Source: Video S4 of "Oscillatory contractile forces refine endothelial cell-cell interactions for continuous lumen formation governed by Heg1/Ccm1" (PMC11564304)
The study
The authors film living, anaesthetised zebrafish embryos while sprouting vessels join to form the dorsal longitudinal anastomotic vessel (DLAV), and test what the cerebral cavernous malformation-related genes krit1 (ccm1) and heg1 do in it. Tip cells at the top of neighbouring sprouts meet and make contact there. krit1 mutants are already known to lack blood flow.

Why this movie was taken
It follows tip cells in a krit1 mutant so that the cell-cell junctions and the body of an individual cell can be seen together. Cdh5-Venus (green) marks endothelial cell-cell junctions. GFP, expressed only in some endothelial cells (mosaic) and shown in red, fills the labelled cell. Confocal imaging, single panel, from 30 hours post-fertilisation. The printed clock runs from 00:00 to 80:10, apparently minutes:seconds, which over 75 frames gives about 65 s per frame. No scale bar is given.

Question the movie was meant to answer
In a krit1 mutant, what shapes do the junctions take over time, and how does the labelled cell lie relative to them and to its neighbour?

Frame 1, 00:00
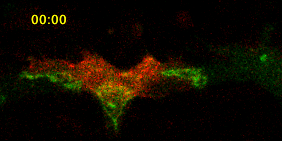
At the top of an intersegmental sprout, an endothelial tip cell has already spread along the embryo's dorsal side and is touching its neighbours on both sides, an early stage of DLAV assembly. Its mosaic cytosolic GFP shows a T-shaped body with two arms and short dorsal protrusions. Cdh5-Venus marks VE-cadherin, the adhesion protein that holds endothelial cells together.

In wild-type embryos, a new tip-cell contact begins as a spot or patch and hollows into a ring whose rim is the junction and whose interior is apical membrane. Rings then lengthen and become interconnected over hours as cells slide over one another, producing a multicellular tube (PMC6119192, PMC11550478). Krit1 and Heg1 are reported to maintain contractility along endothelial junctions, in part by promoting ROCK2 there (PMC11550478, PMC12848307); the movie asks what junction shapes form without Krit1, in embryos lacking flow.

Here both lateral contacts are elongated, narrow patches rather than simple spots, and one ends in a small loop away from the cell centre, so apical membrane may already be enclosed there. Below, Cdh5 outlines a funnel tapering into the stalk, probably the border with the cell beneath. The labelled cell overlaps these junctions, but no open lumen can be identified yet.

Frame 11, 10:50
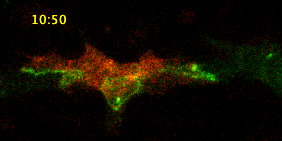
The tip cell keeps its overall T shape while the junctions around it are rebuilt within minutes. On the arm facing the more strongly Cdh5-Venus-positive neighbour, the terminal loop narrows by about 5 minutes. The junction's outer end then advances toward that neighbour as a pointed strand, leaving a forked patch with two bright accumulations. Any apical membrane enclosed by that loop was therefore not kept as a stable, opening ring. On the opposite arm, the patch resolves into a thin line along the arm and a separate ventral lobe that changes shape, so one contact contains both linear and patch-like junctions.

At the stalk, the funnel's lower apex moves dorsally and its outline becomes shorter and blunter, while an internal bar of Cdh5 condenses into a spot. Faint GFP continues below the apex, so the funnel probably marks an overlap zone rather than a simple lower border of the labelled cell. Junctional contraction or sliding of the partner cell could explain this. Weak or uneven actomyosin pull along Krit1-deficient junctions is plausible, but tension is not measured. There is still no identifiable lumen.

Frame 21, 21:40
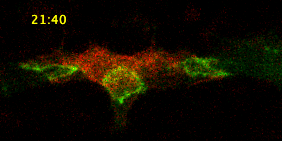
All three of the tip cell's contacts now reorganise into Cdh5-Venus-outlined rings, so losing Krit1 does not prevent patch-to-ring conversion here. Toward the more strongly Venus-positive neighbour, the forked patch spreads into a mesh, then by about 19 minutes into an elongated loop. It ends as an angular ring with a pointed outer strand, and a thin GFP-filled margin runs beneath it, showing the labelled cell reaching under the contact. On the opposite arm, the line and lobe join as a hairpin by 14 minutes and then narrow into a wedge-shaped ring with a linear tail. The lobe is therefore better read as one side of this ring than as a separate junction.

At the stalk, the funnel rounds up, mostly after 18 minutes, while its lower corner stays bright. GFP fills its interior, supporting overlap with a partner cell. Each ring probably encloses apical membrane, but a ring is not proof of an open lumen. With flow absent in these mutants, junctional actin and cell movement are the likelier drivers.

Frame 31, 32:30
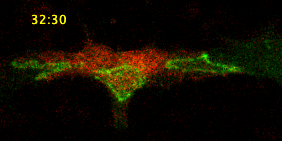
The mutant tip cell's rings are now being pulled out along the future vessel axis, but they do not widen. Toward the more strongly Cdh5-Venus-positive neighbour, the ring lengthens gradually at both ends, with its inner end moving toward the cell centre and its outer tip over the neighbour. Cdh5 concentrates at a dorsal kink from about 25 minutes. This fits cells sliding over one another to enlarge their overlap, and the kink may be a site of local pull.

The opposite ring is less stable. It closes into a narrow lens, then its two sides spread outward as separate strands, leaving a fork with little or no resolvable interior.

At the stalk, the rounded ring becomes an inverted triangle, and the corner toward this forked contact gathers Cdh5 and stretches along the arm. The gaps between stalk and lateral junctions shrink, yet none visibly merge. GFP still fills the stalk ring, so overlap persists without an identifiable lumen. Krit1 loss therefore permits elongation here; whether it causes the uneven shapes needs wild-type comparison.

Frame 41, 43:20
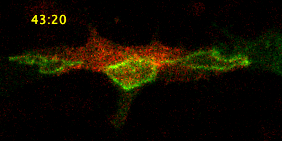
The mutant tip cell's stalk ring and neighbour-side ring now approach each other until they almost join, on the side of the more strongly Cdh5-Venus-positive neighbour. The stalk ring loses its deep apex and becomes a broad, blunt polygon. Its bottom moves dorsally, and from about 38 minutes the whole ring slides toward that neighbour while the stalk tilts behind it. The opposite contact does not follow, so the gap on that side widens as the stretched corner retracts.

On the neighbour's side, the ring lengthens at both ends: its outer end advances over the neighbour and pinches into a small second loop, while its inner end draws into a thin strand. By 42–43 minutes Cdh5 bridges to the stalk ring with no clear break, though fusion is not resolved. Its middle broadens and the dorsal kink softens into a shoulder. On the opposite arm, the fork's strands reconnect by about 40 minutes into a small ventral loop beside a narrow lens.

Krit1 loss thus still allows rings to approach and re-form, but gains are uneven and reversible. Unbalanced junctional pull or cell sliding could explain this. GFP still overlies the stalk ring, which fits overlap with a partner; because the labelled cell can form one wall of a pocket, this does not show whether a lumen lies between them.

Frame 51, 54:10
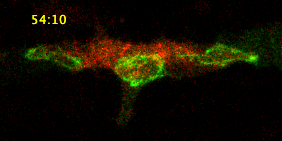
The mutant tip cell loses the near-junction of the last interval: two neighbouring rings that had almost met separate instead of merging. The thin Cdh5 strand reaching the stalk ring recoils within about 2 minutes into a short, bright inner tip. Only a faint strand has extended back by 54:10, and a gap remains. At the ring's outer end, over the neighbour, the small loop collapses into a dense Cdh5 knob, while its middle stays open as a diamond.

The opposite junction shortens from both ends by about 48 minutes, with a bright bar at its retracting inner end. It then partly re-extends as two loops joined at a narrow waist, the figure-eight (∞) outline the authors also report in other krit1 and heg1 mutants. GFP enters both loops, so the labelled cell reaches under both. The stalk ring loses its pointed corner and rounds up after about 50 minutes, with Cdh5 gathering in a ventral spot. Local line tension could explain recoil and rounding, and too little steady pull along the junction could leave the loops twisted; neither is measured.

The late shift of the whole cell is mostly sample drift. Separation alone is not a mutant trait: in the authors' wild-type movie the tip–tip and stalk junctions also stay apart for over 80 minutes.

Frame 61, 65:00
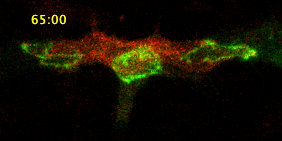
The mutant tip cell now broadens the lateral rings it had been drawing into strands. Toward the more strongly Cdh5-Venus-positive neighbour, the ring sends up a brief dorsal spike at about 57 minutes, then flattens and lengthens as its dense outer knob splits into two close junction lines. The lines condense into a knob again by about 64 minutes. In wild-type DLAV, junction-based lamellipodia at ring ends lay down a new junction that merges with the old one and helps the ring elongate (PMC6119192); this cycle resembles that, but actin is not imaged. At the inner end, the ventral side pulls away from the thin strand, leaving an open gap, and by 65:00 the strand's tip has only a short second branch.

On the opposite arm, the inner loop widens by about 57 minutes, while the outer loop becomes a dim triangle with a Cdh5 spot at its tip; the waist between them persists.

At the stalk, the ventral spot spreads into a straight, bright edge, while dorsal Cdh5 becomes a patchy band. The authors' 3D view of what appears to be this cell at this stage resolves the band as short Cdh5 bars reaching into the ring, perhaps adhesion not yet cleared from the apical area. Contractile pull could straighten the ventral edge. Lumen state remains unknown, because GFP in the overlying cell hides any pocket.

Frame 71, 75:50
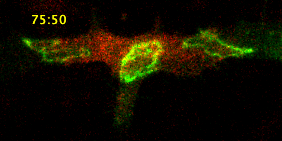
The mutant tip cell keeps reshaping its rings without linking them. At the stalk, the straight ventral edge bows outward by about 68 minutes, so whatever straightened it was not sustained. The corner facing the opposite arm then retracts. From about 72 minutes the ring narrows and tilts into an oblique oval, extending dorsally toward the more strongly Cdh5-Venus-positive neighbour. The patchy dorsal band resolves into a rim with a second strand just inside it, which could be a folded junction or adhesion still being cleared.

On the neighbour's side, the dorsal kink sharpens again by about 70 minutes, the middle opens as a diamond and the outer end thins into a tail. The gap to the stalk ring widens, then narrows again without closing. On the opposite arm, the inner loop first lengthens toward the cell centre. A Cdh5 strand divides it from the outer loop throughout, so the figure-eight is not resolved into one ring, although the outer loop's inner side opens from about 74 minutes. GFP reaches into both loops, so the labelled cell takes part in both halves of this contact.

Shifting junctional pull combined with cell sliding could produce these exchanges. GFP still overlies the stalk ring; this shows overlap, but neither confirms nor excludes a lumen beneath it.

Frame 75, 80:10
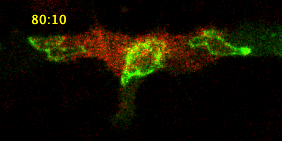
The mutant tip cell ends the movie with both lateral contacts shortening instead of joining the stalk ring. Toward the more strongly Cdh5-Venus-positive neighbour, the ring draws in from both ends. Its outer tail condenses into a dense Cdh5 knob, mostly in the last 2 minutes, while a small inner loop becomes distinct from the open middle and the gap to the stalk ring stays open. On the opposite arm, the strand dividing the outer and inner loops persists, and the outer loop's inner side closes again, so the figure-eight remains.

At the stalk, the ring's lower corner is drawn ventrally into a short, Cdh5-rich spur from about 78 minutes. Pull from the stalk partner, or that cell sliding ventrally, could explain this.

Over 80 minutes, these krit1-mutant contacts form rings and lengthen, but subdivide and retract without settling. Cdh5 meanwhile builds up at the stalk ring, where its total signal reaches about 2.5 times the starting level, while the opposite contact stays almost level; adhesion is therefore not lost overall. Lack of merging is not itself abnormal at this age, since wild-type junctions can also stay separate this long. Poorly sustained junctional contractility is the likelier cause of the persistent twists, given Krit1's reported role in maintaining it (PMC11550478), but tension is not measured here. No lumen can be identified, or excluded under the GFP-filled cell.

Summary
In normal DLAV assembly, tip cells from neighbouring sprouts meet, and their VE-cadherin contacts open into rings around apical membrane. Over hours the rings lengthen and interconnect as cells slide over one another, building a multicellular tube. In this krit1 mutant, the GFP-labelled tip cell already contacts both neighbours at 00:00, through elongated Cdh5-Venus patches, and has a funnel-shaped junction at the stalk. By 21:40 all three contacts are rings. The ring on the more strongly Venus-positive neighbour lengthens, and by 43:20 its inner strand bridges almost to the stalk ring. That strand recoils within about 2 minutes, and the ring shortens by 80:10. The opposite contact passes through lens and fork shapes, then from about 47 minutes is a two-looped figure-eight that never resolves. The stalk funnel rounds up, becomes a polygon, then a tilted oval with a ventral spur, while its total Cdh5 rises about 2.5-fold. No rings stably merge, but wild-type junctions in the authors' movie also stay separate for over 80 minutes. No lumen is identifiable, and GFP in the overlying cell would hide one. Krit1 is reported to maintain junctional contractility (PMC11550478), so poorly sustained pull probably contributes; it was not measured.

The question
Mostly answered for shape, partly for cell position. The mutant's junctions form elongated patches (00:00), rings (21:40), narrow lenses and forks (32:30), drawn-out loops with pointed ends (43:20), and a figure-eight plus a ring with a dense Cdh5 knob (54:10 to 80:10). Most shapes interconvert within minutes; the figure-eight persists for over 30. The labelled cell stays a continuous T-shaped body joining the three contacts. Its arms reach under or alongside the lateral rings, and its GFP enters both loops of the figure-eight, at about a third to two-thirds of the arm's level, so it takes part in both. GFP spans the stalk ring and continues faintly into the stalk, which fits overlap with a partner. The unlabelled cells' edges are not resolved, so which cell lies on which side of each loop is uncertain. The authors also describe twisted and figure-eight junctions in wild type, so persistence, rather than the shape alone, may be what Krit1 loss changes; one cell cannot show this.

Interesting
1. The outer tip of the ring on the more strongly Venus-positive neighbour gathers Cdh5 into a knob (about 47–57 minutes), splits into two close lines (about 57–62), then condenses again (about 64–66 and at 80:10). This resembles the junction-based lamellipodia that lay down a new junction at ring ends (PMC6119192). The cycling is clear; the mechanism is a guess. Imaging F-actin and ZO1 with Cdh5 would test it.

2. Two rings almost join at 43:20, then one recoils within about 2 minutes. The strand may be under brief local tension, with adhesion too weak, or pull too poorly sustained, to complete merging. I am confident of the separation, less so of the cause. Compare approach and separation rates in wild-type siblings, and in mutants with RhoA locally activated, which the authors report unties twisted krit1 junctions.

3. Cdh5 builds up steadily at the stalk ring while the opposite contact stays almost level and the neighbour-side one rises far less. The older tip–stalk contact may keep maturing, or fail to clear Cdh5 from its apical area, where bars are seen. The difference is clear, though depth could contribute. Imaging Cdh5 with an apical marker in 3D, in both genotypes, would test it.

